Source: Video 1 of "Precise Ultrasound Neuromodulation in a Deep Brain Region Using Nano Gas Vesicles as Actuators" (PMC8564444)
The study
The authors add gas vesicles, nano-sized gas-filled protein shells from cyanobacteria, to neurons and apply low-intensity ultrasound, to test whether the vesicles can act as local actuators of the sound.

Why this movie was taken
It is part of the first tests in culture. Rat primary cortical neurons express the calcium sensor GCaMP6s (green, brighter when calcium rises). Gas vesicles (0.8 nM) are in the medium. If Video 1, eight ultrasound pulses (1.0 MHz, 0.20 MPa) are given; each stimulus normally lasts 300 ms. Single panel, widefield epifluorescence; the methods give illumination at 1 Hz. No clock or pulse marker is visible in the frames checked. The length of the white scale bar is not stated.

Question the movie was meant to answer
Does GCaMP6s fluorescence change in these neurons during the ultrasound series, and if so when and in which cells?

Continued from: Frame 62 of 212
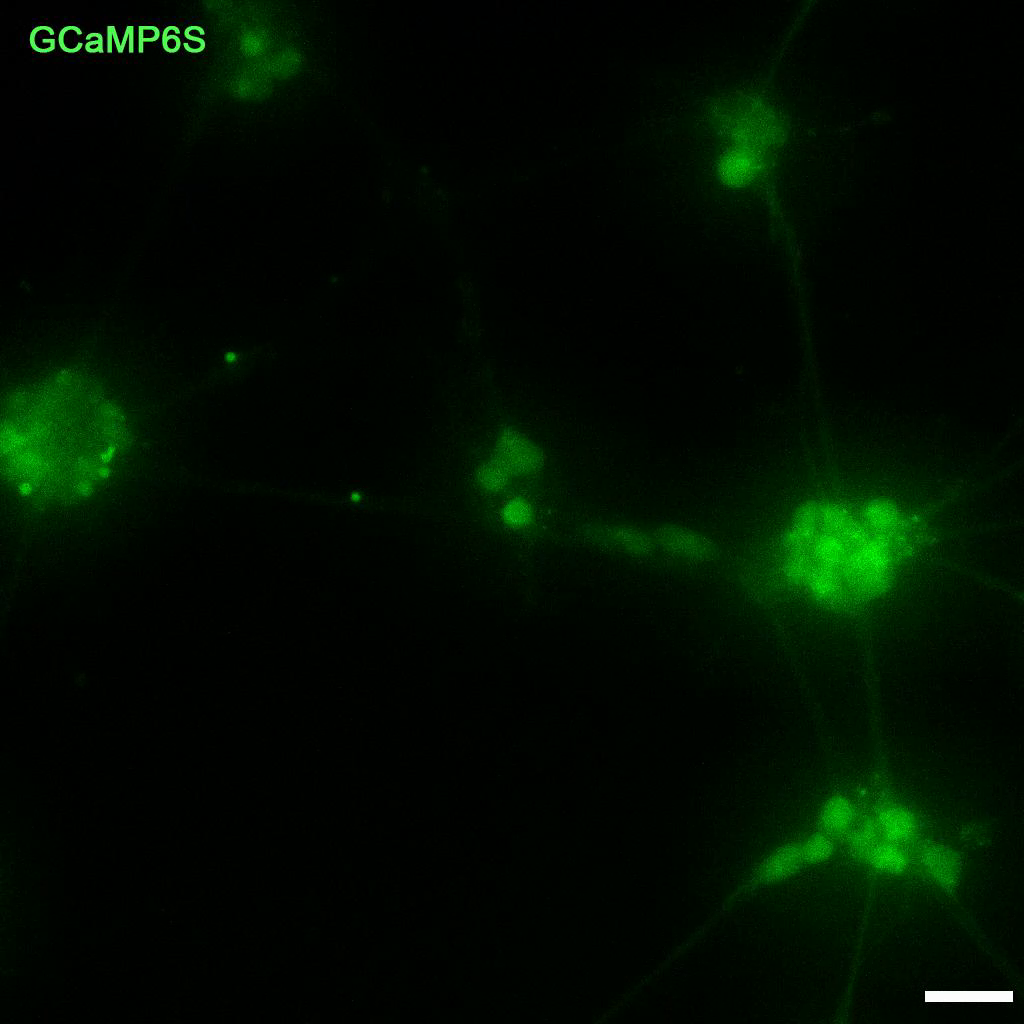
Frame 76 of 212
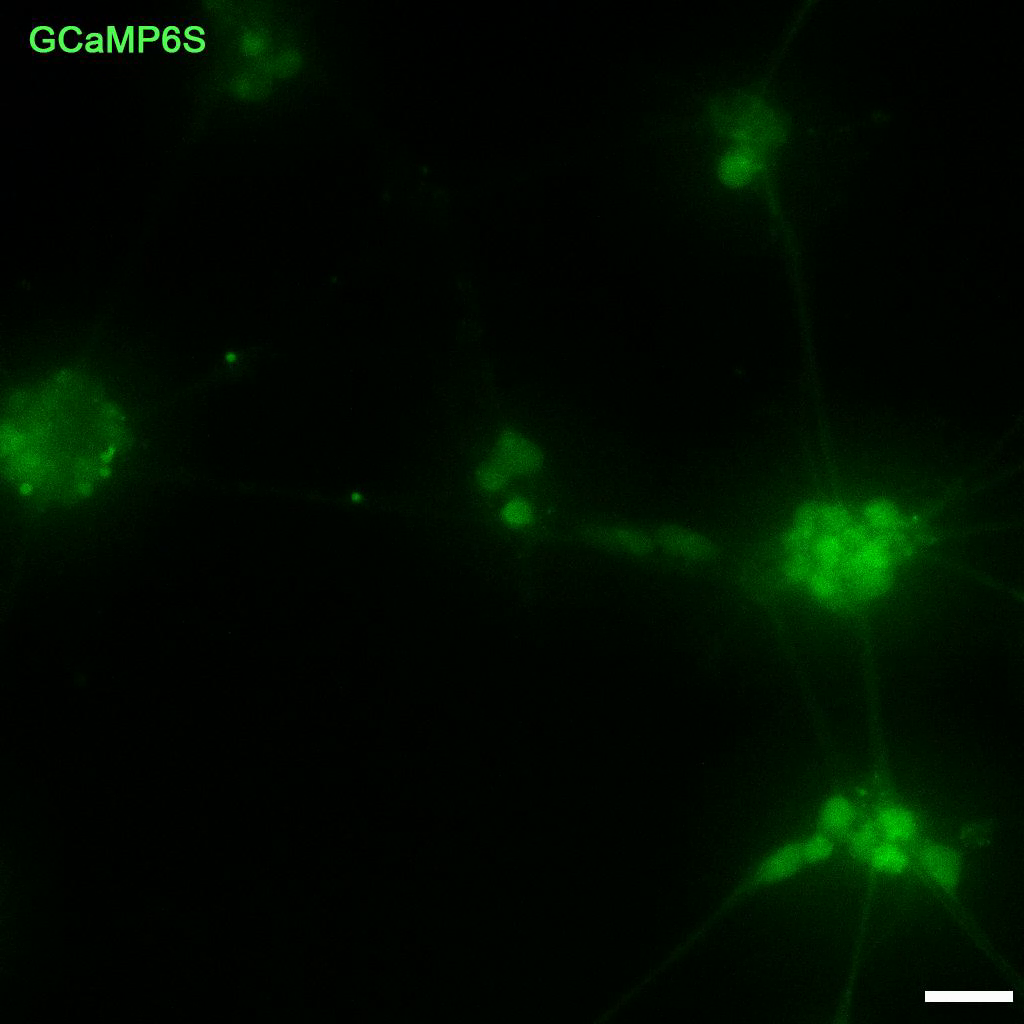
The neurons are clearing the second calcium load in the same order as the first. GCaMP6s begins to fall in the left and upper-left clumps about six to seven seconds after the pulse, then in the upper-right, central and bridging cells, then in the large right clump, and last in the clump below it. At frame 76 about three quarters of this pulse's rise is gone in the left and upper clumps, half in the large clump, but only a quarter in the one below it. The isolated puncta have fallen as far as the left clump.

Plateaus also last longer than after the first pulse, by a second or two in most groups and about three in the clump below. Slower recovery with a raised starting level fits pumps and mitochondria still occupied with earlier calcium.

Within the lower clump the somata now differ: one stands about 2.3 times above its original baseline while a neighbour is near 1.7. A uniform optical change would not separate neighbours, so this favours real differences in calcium load.

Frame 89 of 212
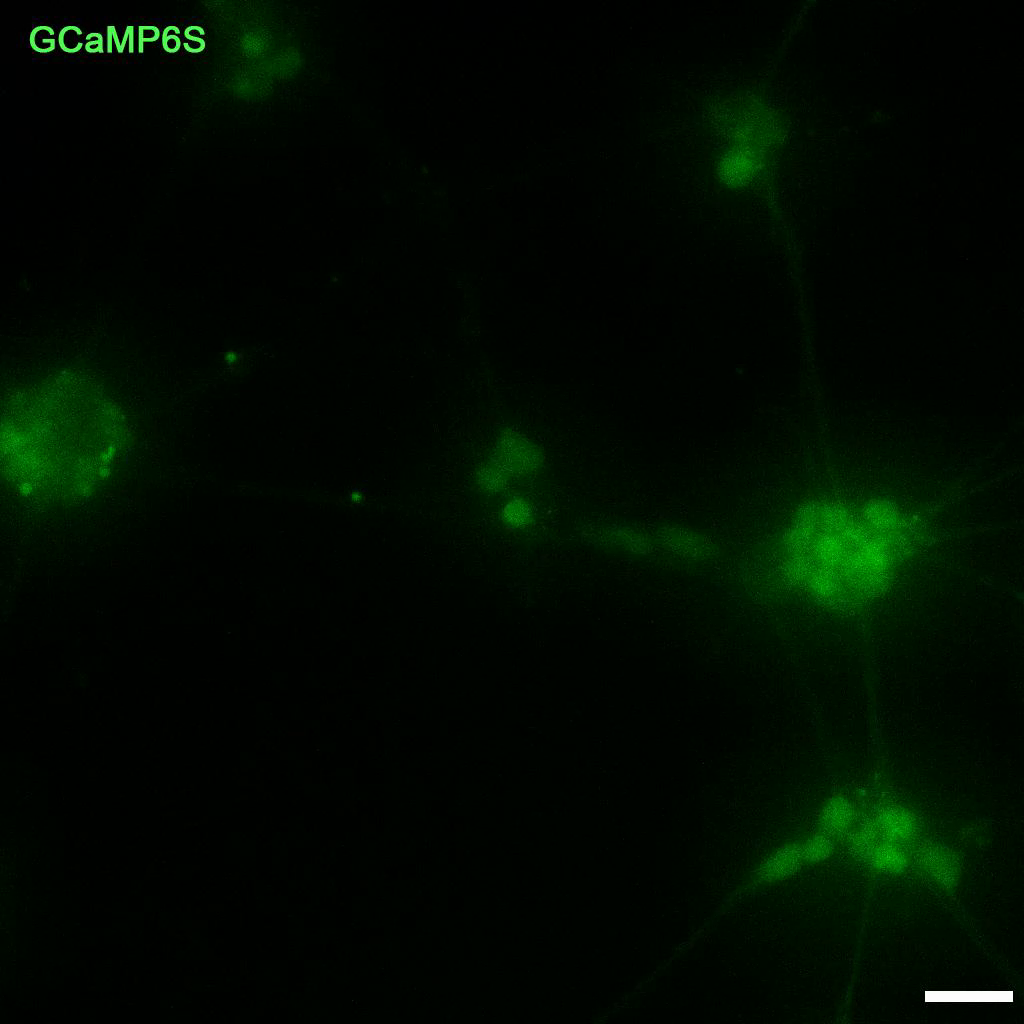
The neurons are in the slow part of their second recovery, and they are not returning to rest. GCaMP6s falls most in the large right clump and the clump below it, which plateaued longest, and only slightly in the left, upper and central groups. All are within about a quarter of this pulse's rise of where they stood before it. Against the original baseline, however, the large clump is still about 43 percent up, the one below it about 50 percent, and the left clump about 24 percent.

Each pulse therefore leaves calcium behind, and the resting level is climbing stepwise. Either 30 seconds is too short for pumps, exchangers and stores to clear the load, or a small leak or extra firing persists after the sound stops.

The isolated puncta have also fallen from their peak, so they offer no calcium-independent reference against bleaching; the stepwise rise itself argues against strong bleaching. No second burst occurs in the 29 seconds after the pulse.

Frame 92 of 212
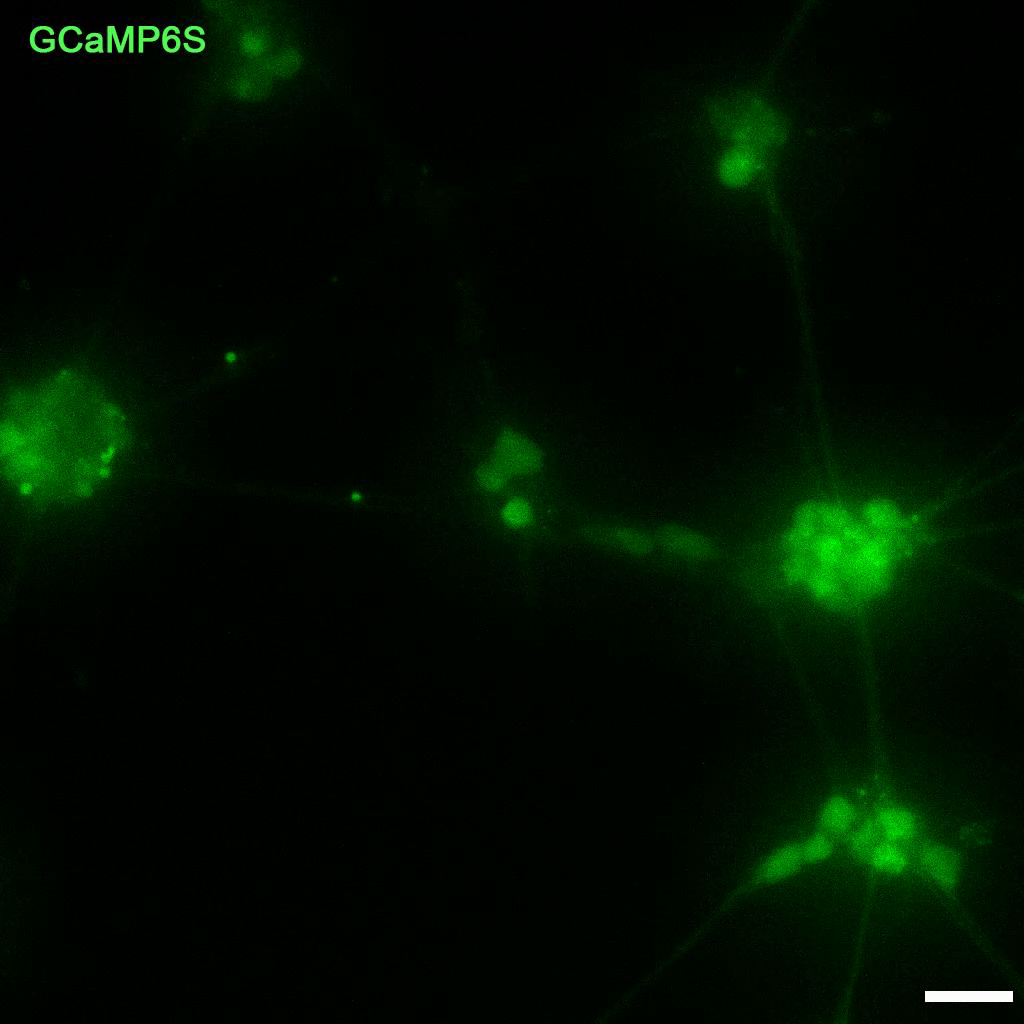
The neurons answer a third pulse with another calcium rise, again 30 frames after the last. GCaMP6s is at its pre-pulse level in the "US ON" frame (90), up about 15 percent in frame 91, and up about 40 percent everywhere in frame 92. The large right clump, the one below it, the left, upper and central groups, the bridging cells and the isolated puncta all gain between 36 and 44 percent, so there is no favoured clump.

The proportional gain has shrunk from 60 to 85 percent in the first two responses of most groups. Much of that comes from the higher starting level, but the added signal is also smaller in every clump. The cells are responding from raised calcium rather than from rest, so partial channel inactivation or reduced entry is plausible.

Three pulse-locked responses make chance bursting very unlikely. The evenness suits a sound field that reaches all the cells alike more than spread outward from one excitable hub. Whether the vesicles are required remains untested here.

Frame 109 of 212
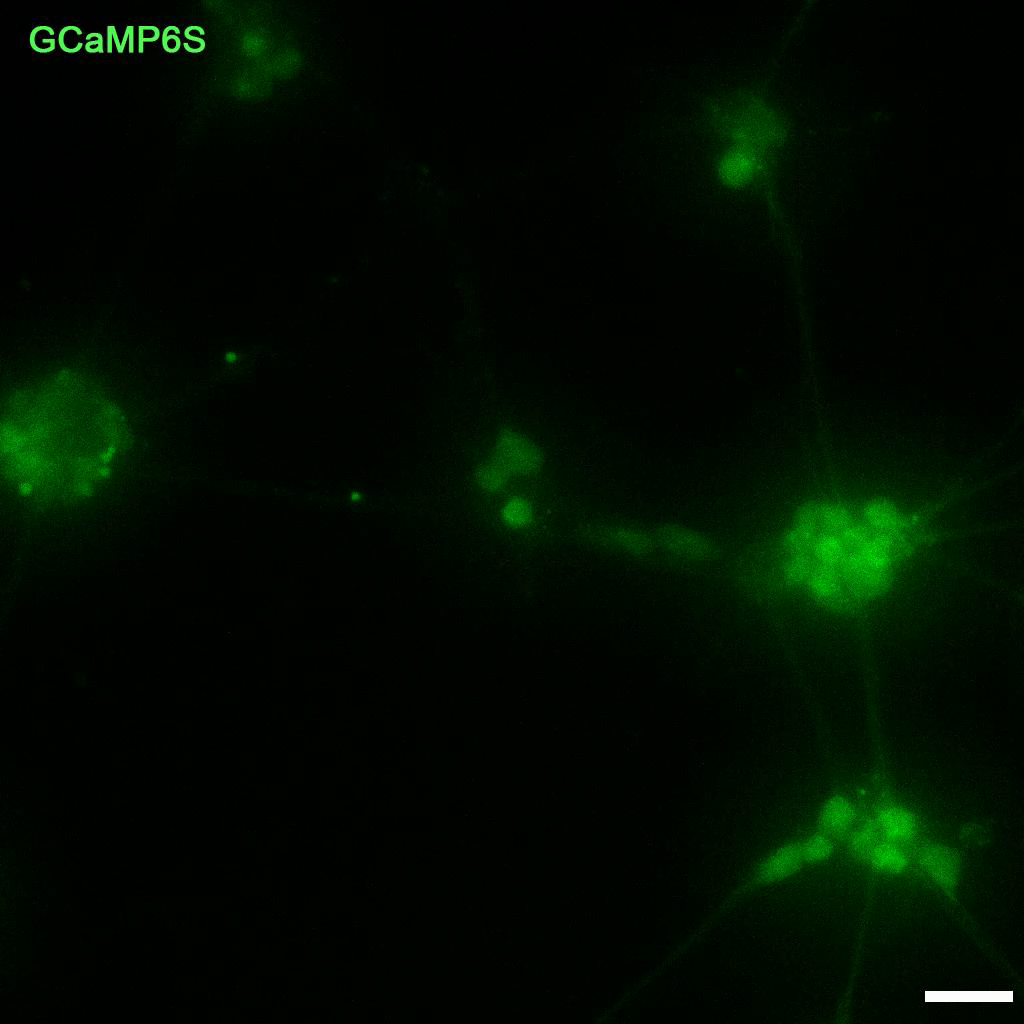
The neurons are clearing the third calcium load along the same spatial sequence. GCaMP6s breaks from its plateau first in the left and upper-left clumps, about seven seconds after the pulse, then in the upper-right, central and bridging cells, and only after about frame 103 in the large right clump and the one below it. By frame 109 three quarters of the rise has gone in most groups, two thirds in the large clump and half in the one below.

In the two clumps that recover last, the signal creeps up by about five percent during the plateau instead of holding flat. Calcium entry or release therefore slightly outpaces removal for ten seconds after a 300 ms stimulus. Channels gated by calcium itself, such as TRPM4 in other cortical neurons [PMC8789820], could keep the cells depolarised; continued firing or slow vesicle motion are alternatives.

The isolated puncta decline with the nearby cells. Three repeats of one order across cells, processes and puncta point to a stable spatial influence as well as each cell's own clearance.

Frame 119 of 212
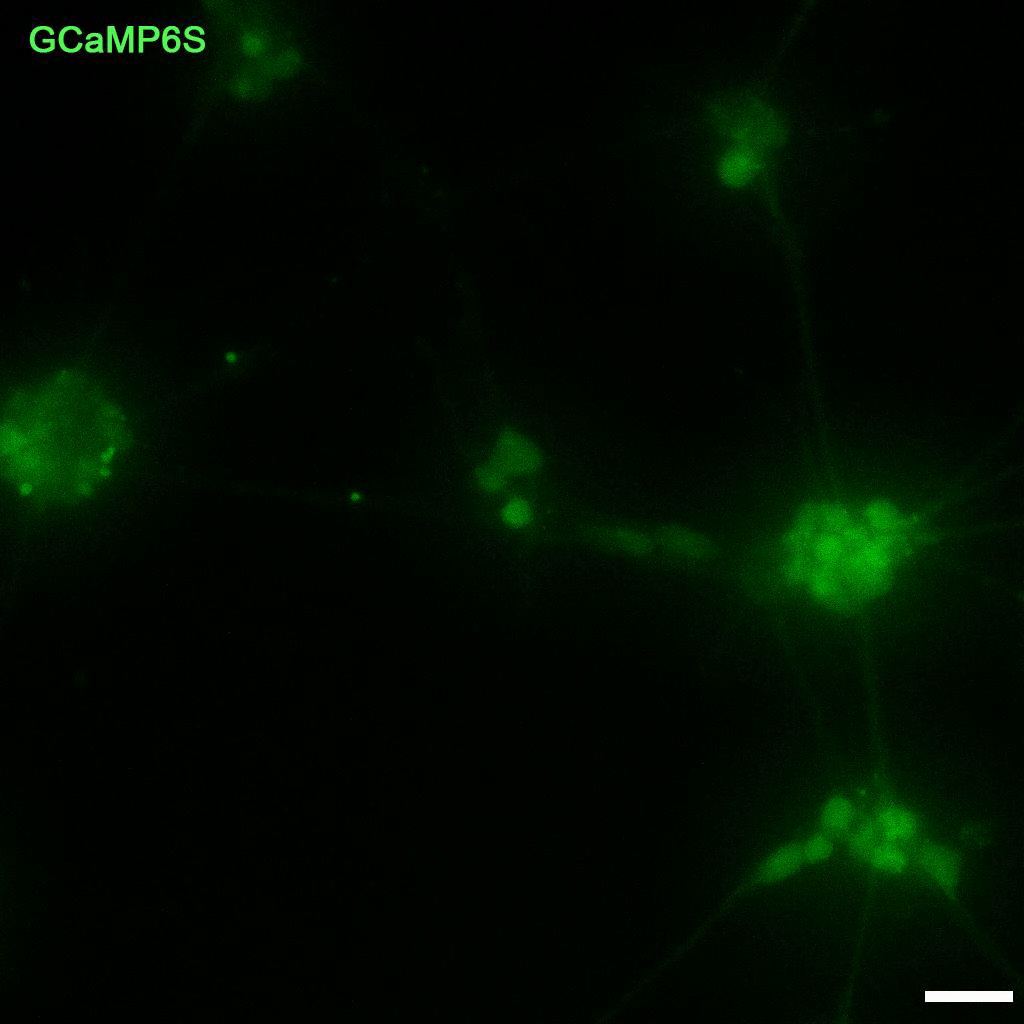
The neurons finish the fast part of the third recovery, and most of the remaining fall is in the two clumps whose plateaus lasted longest. GCaMP6s drops by about a tenth in the large right clump and a sixth in the one below it, and by roughly 3 to 7 percent in the left, upper and central groups. All groups converge on a level close to the one before this pulse.

That level is well above the original rest: about 50 percent up in the large clump and the one below it, and 30 percent up in the left clump. The small change in the left, upper and central groups therefore does not mean that they are near their first resting calcium; they have settled on a raised plateau. The step added by this cycle is smaller than the steps added by the first two, so entry and removal are approaching balance over a 30-second cycle.

No burst occurs in the 29 seconds after the pulse. Another is due at frame 120 if the spacing holds.

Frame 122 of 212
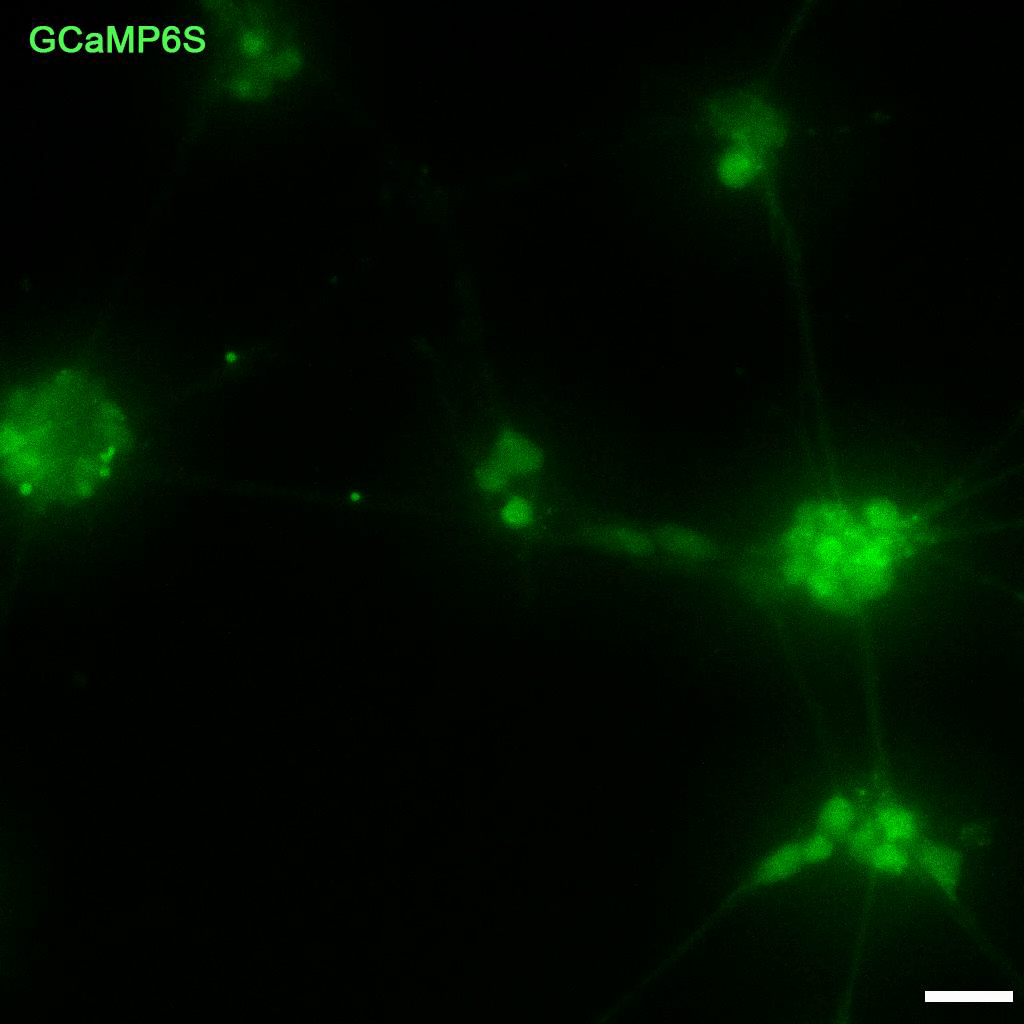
The neurons respond to a fourth ultrasound pulse on schedule. "US ON" appears in frame 120 with GCaMP6s at its pre-pulse level; every group is up 10 to 15 percent in frame 121 and 31 to 39 percent in frame 122. The clump below the large one now gains proportionally least and the left, upper and central groups slightly more, so the first pulse's weak advantage for the right-hand clumps has gone.

The response does not fail with repetition, but it does shrink. In the large clump the rise was about 86, 59, 41 and now 34 percent of the pre-pulse level, while the peak has stayed near twice the original baseline since the second pulse. The cells thus reach about the same ceiling from an ever higher floor. A full sensor is an unlikely cause, since GCaMP6s can brighten about 18-fold in other cells [PMC5138832]. Stronger removal at high calcium, or partly inactivated channels, fits better.

The isolated puncta rise by a similar fraction, and edge sharpness is unchanged.

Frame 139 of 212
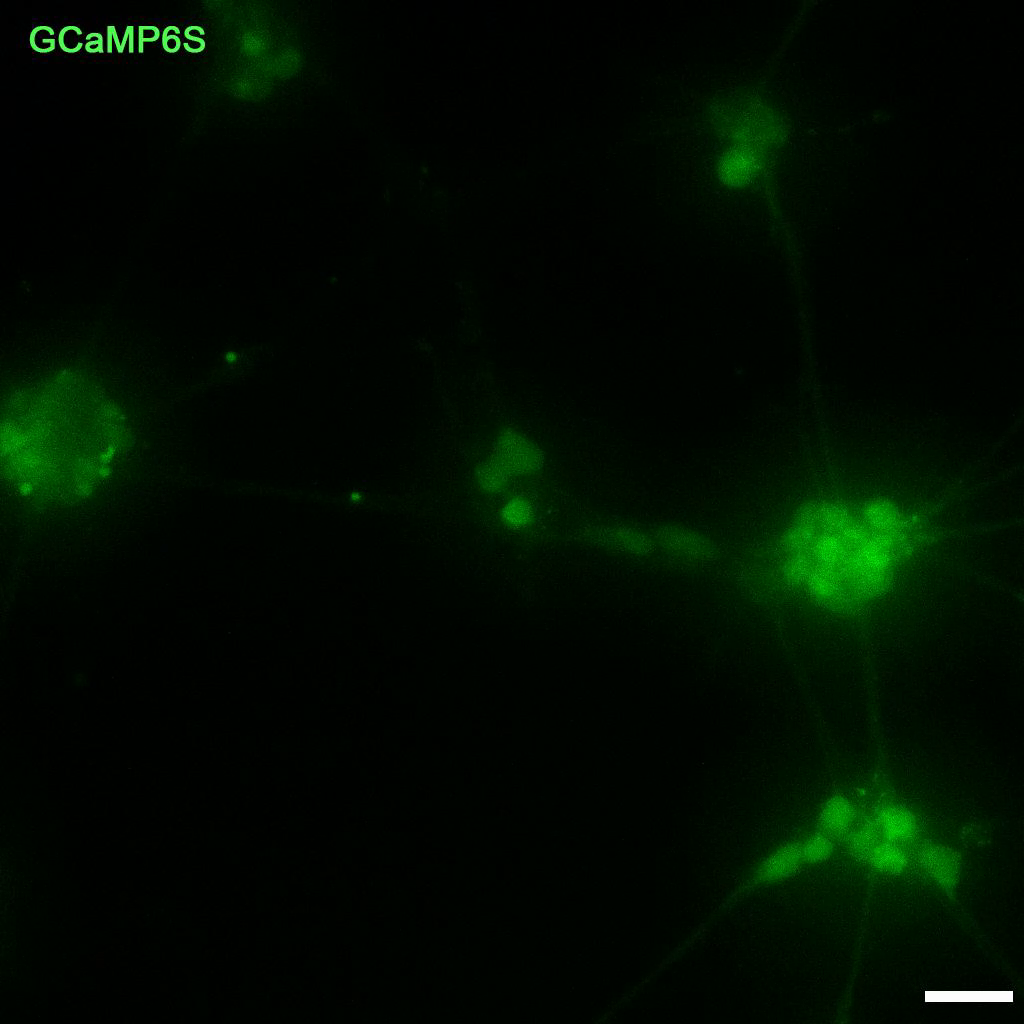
The neurons are clearing the fourth calcium load. GCaMP6s stays high in the large right clump until about frame 133 and a little longer in the clump below it, then falls steeply. By frame 139 the large clump has lost about six tenths of this pulse's rise and the one below it about four tenths. The left and upper groups, whose plateau ended near frame 127 to 132, have lost about eight tenths or more. The bridging cells have lost about two thirds, close to their large neighbour, so they fit into the sequence between the central group and the large clump.

The plateaus are now about three to six seconds longer than after the first pulse in most groups. Pumps and mitochondria working from a raised calcium level could prolong recovery; sensor saturation is a weaker explanation, because the strongest soma has reached only about 2.4 times its baseline.

The somata keep their outlines and the clumps stay intact about 19 seconds after the pulse, so there is no visible gross damage, though small leaks would need a dye test.

